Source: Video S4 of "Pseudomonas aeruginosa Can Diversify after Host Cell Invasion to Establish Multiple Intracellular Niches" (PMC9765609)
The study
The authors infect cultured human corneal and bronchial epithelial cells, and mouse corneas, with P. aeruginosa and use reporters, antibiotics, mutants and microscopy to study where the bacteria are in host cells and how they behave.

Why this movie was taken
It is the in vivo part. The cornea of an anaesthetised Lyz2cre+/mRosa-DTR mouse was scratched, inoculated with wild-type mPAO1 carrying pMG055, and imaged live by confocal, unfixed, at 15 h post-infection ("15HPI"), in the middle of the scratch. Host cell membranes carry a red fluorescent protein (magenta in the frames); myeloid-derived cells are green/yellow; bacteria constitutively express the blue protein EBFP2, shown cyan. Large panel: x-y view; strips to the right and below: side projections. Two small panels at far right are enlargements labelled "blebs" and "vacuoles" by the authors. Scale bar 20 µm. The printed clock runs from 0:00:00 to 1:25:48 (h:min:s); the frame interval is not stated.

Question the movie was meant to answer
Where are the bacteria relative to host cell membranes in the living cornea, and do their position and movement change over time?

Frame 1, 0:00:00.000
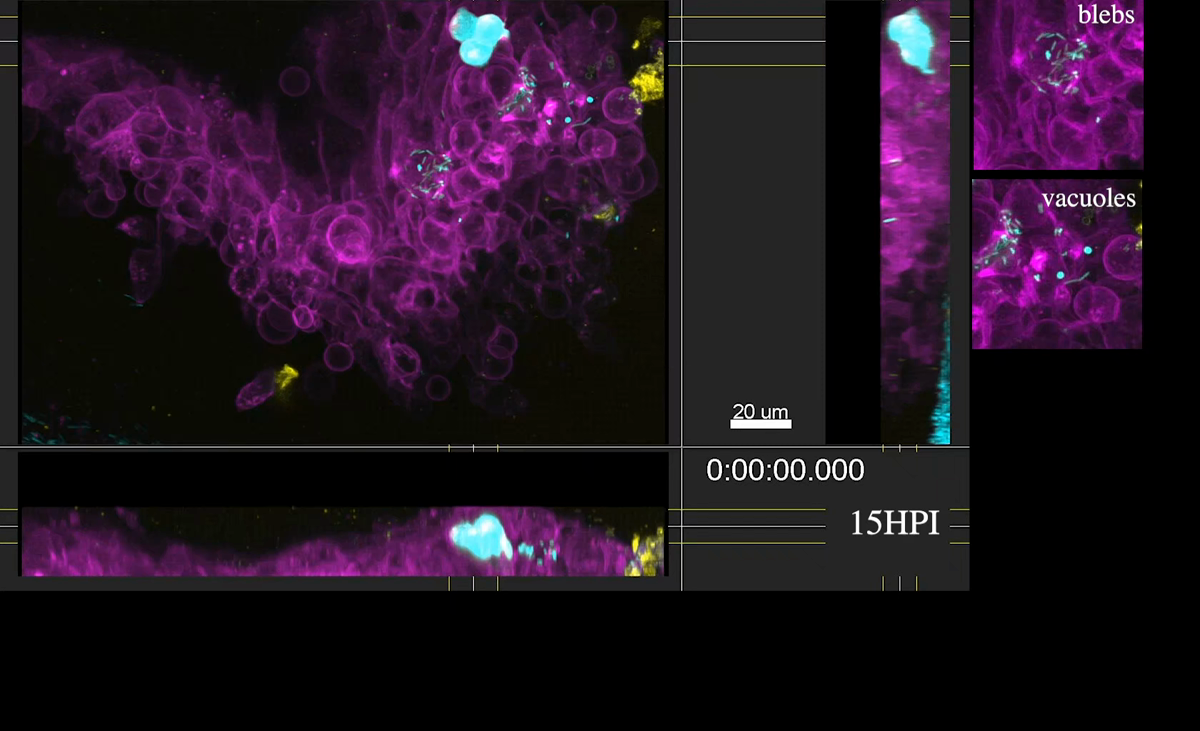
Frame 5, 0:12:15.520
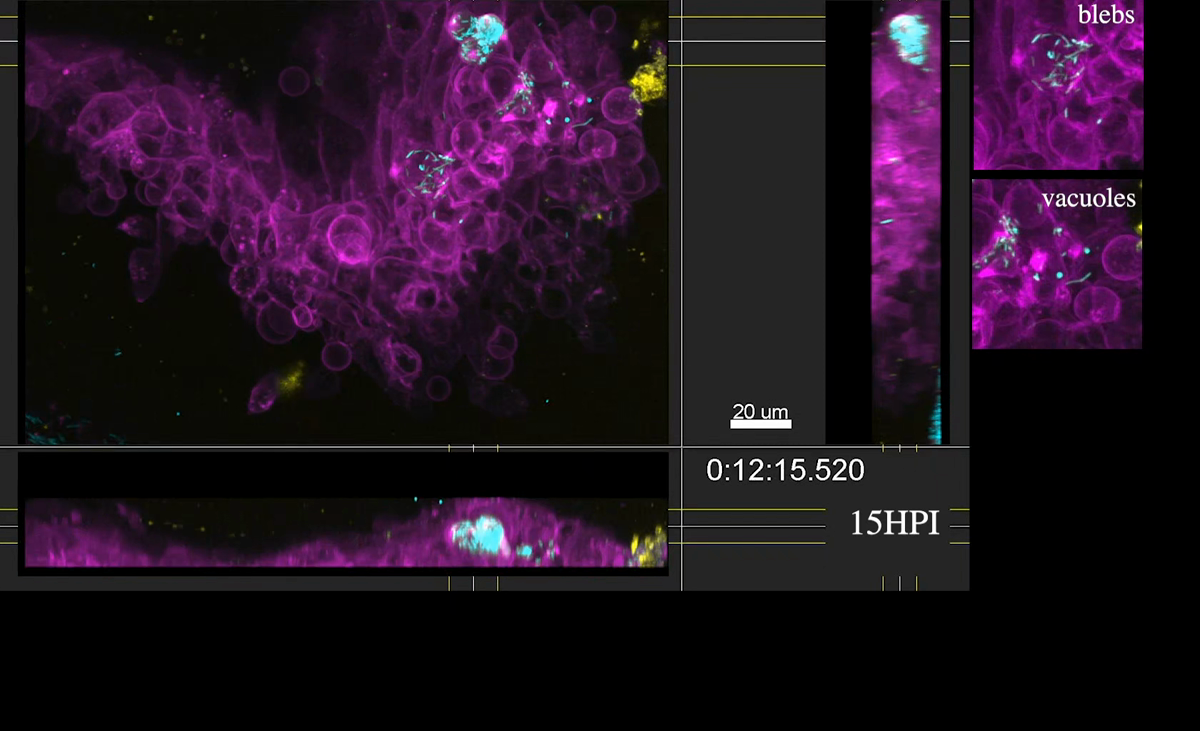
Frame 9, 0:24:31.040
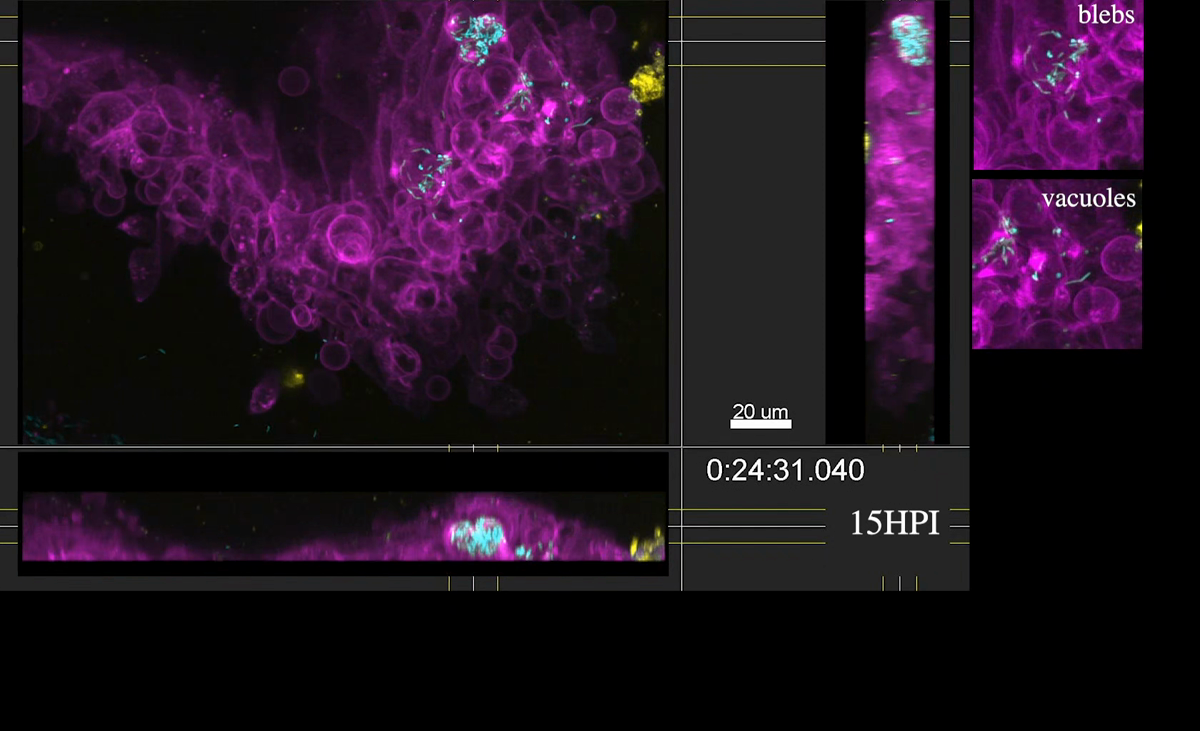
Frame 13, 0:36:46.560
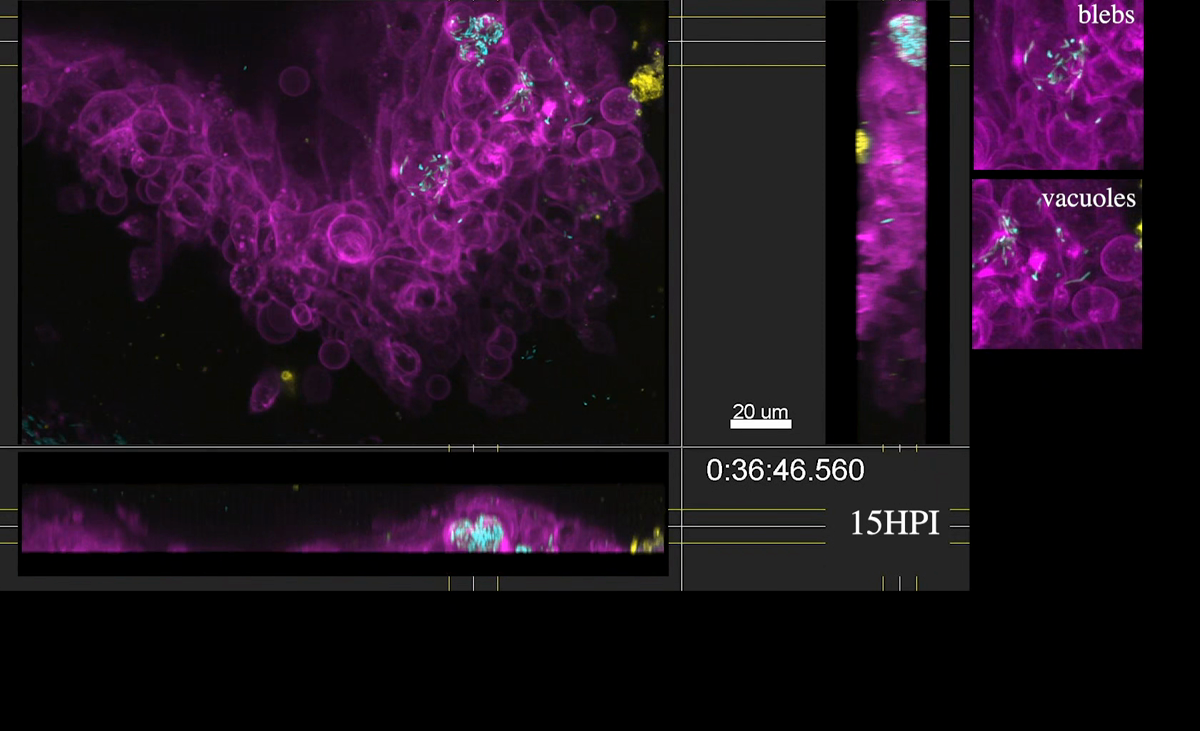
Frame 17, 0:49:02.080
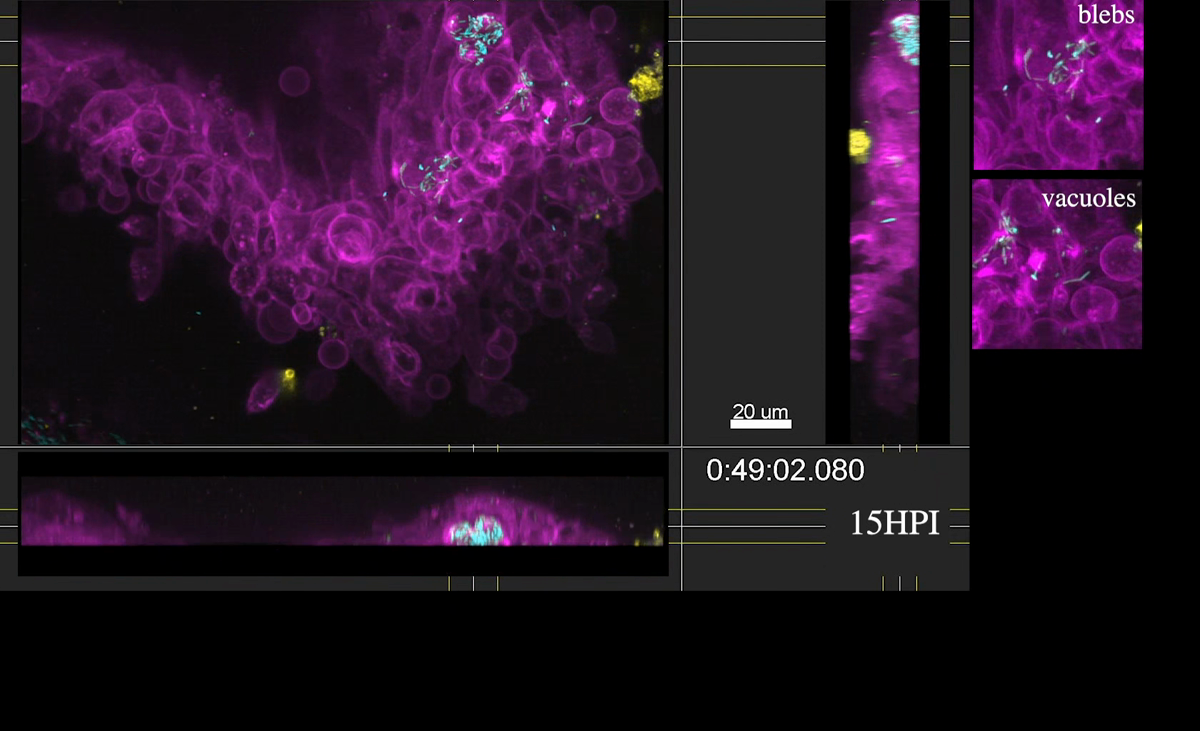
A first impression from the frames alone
Smooth, filled lobes empty one after another and leave nearly still rods. Frames: at 0 min the mass is uniform with three rounded, smooth-edged lobes. The left and lower lobes lose the fill by 6 min, the upper right one partly by 12 min, and almost all of it is rods by 18 min. Inference: separate stepwise losses fit distinct membrane compartments that held free EBFP2 or fast-moving bacteria and failed in turn. Detector saturation relieved by bleaching is a serious alternative.

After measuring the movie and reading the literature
Blue glow leaves bacteria-filled lobes at different times
In one living mouse cornea, a blue glow filling three lobes packed with bacteria is lost while the bacteria stay lit, and one lobe appears to lose it about six minutes after the other two, for a reason that was not tested.

What cannot be tested comes first: there are no raw intensities, no change of laser dose, no dye to reveal membrane rupture and no second recording. The cause of this event is therefore open.

Fifteen hours into infection, three rounded lobes packed with P. aeruginosa lie at the upper edge of the scratched cornea. At first they are solid cyan; within 20 minutes rods stand out. In 3 of 3 lobes the glow between rods is lost. The rods are not: 27 of 27 bright spots in the lobes kept at least 70 % of their contrast, although these were picked at 24 minutes and favour survivors. Outside the lobes 39 of 58 objects did so. So the fill and the rods behave differently.

The first reader saw the lobes empty in turn. Two lobes begin over the display ceiling, so a brighter lobe would seem to clear later even if all faded together. A single scaled curve does fit the lobe interiors to about 10 %. I nearly stopped there, but a curve delayed by six minutes in the upper right lobe fits as well or better. The unsaturated outer rim separates the two ideas. In the first interval the rims of the left and lower lobes dropped to 0.21-0.43 of their start, while the upper right kept 0.72-0.80; it then fell to 0.33-0.48 in the next interval. Loss that speeds up is not what one fading curve gives: simulations with blur and clipping predicted 0.53-0.65 for that second interval in their best matches. Some blur settings do reach the first-interval values, and a complete delay predicts no first loss at all, so neither model is exact.

I conclude that 1 of 3 lobes lost its fill later, gradually rather than in a step, and that the other 2 cannot be ordered. Separate pools that leaked or changed at different times are my leading reading, at about 45 %. Bleaching behind saturation, perhaps delayed by self-quenching in the densest lobe, remains close behind. Swimmers coming to rest are contradicted in the left lobe, where rods were already in place. Nothing shows a membrane breaking.

The fill could be protein from lysed bacteria, as in biofilms, or pyoverdine. The paper prints the bright mass in Fig. 9, outside its insets, and I found no comment on it. Movie S6 comes from this same recording, and S5 probably does, so nothing is replicated.

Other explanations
1) Bleaching plus display saturation, about 35 %. For: smooth tails, common interior curve (rms 0.095), 8-bit clipped data. Against: the upper-right rim loss accelerates; rods do not fade, so it needs a second fluorophore or unrenewed protein outside cells. Self-quenching or absorption in the densest lobe could delay its apparent bleaching (inference, untested). 2) Fast swimmers that stop, about 7 %. Against: left-lobe rods already in place at 0 min (r = 0.74 v 24 min); moving rods in the S5 bleb still appear as rods. Not excluded for the two saturated lobes. 3) Focus or z drift, about 5 %: the stack truncates, but mostly after 40 min, and rods hold position. 4) Other, about 8 %. Identity of the fill is undecided: pyoverdine, EBFP2 from lysed bacteria (cf.), or host autofluorescence.

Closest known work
Nearest opened: PMC4834629, explosive lysis of P. aeruginosa releases cytoplasmic CFP in biofilms; same possible source of diffuse protein, but not in host cells and no staggered loss from lobes. PMC4964584 (opened): engineered Salmonella lysis releases protein into host cytosol; designed, other species. PMC11276341 (opened): violet-excited cyan fluorescence requires pyoverdine; plates, not tissue. PMC9373304 (opened): bleaching rates separate similar fluorophores; method only. PMC12339937 and PMC8853526 (opened, passages): same group, no diffuse fill found in passages read. PMC3813593, PMC10873284 (opened): pyoverdine imaging, no match. PMC7917920: abstract only. PMC2346716 (bleb niche) could not be opened. Left as new: diffuse fill distinct from rods in corneal lobes, with one lobe losing it later.

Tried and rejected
My first draft called this a bleaching artefact on the strength of one scaled curve; its synthetic stepwise control (rms 0.51) was too easy, since a delayed gradual copy fits equally well, and under gamma 2.2 the scaled fit worsens to 0.21. Delaying both lower and upper-right lobes fits worse (0.192). Swimmers stopping is contradicted in the left lobe; texture anisotropy rose (left 0.89 to 1.29 peak, lower 0.90 to 1.15), which could hint at scan-line streaks and is unresolved. Frame repeats: present, harmless. General dimming: mean red did not fall (51 to 63). Haze in a neighbouring rod cluster also faded, more slowly (42 to 20 by 30 min), which fits bleaching or focus.

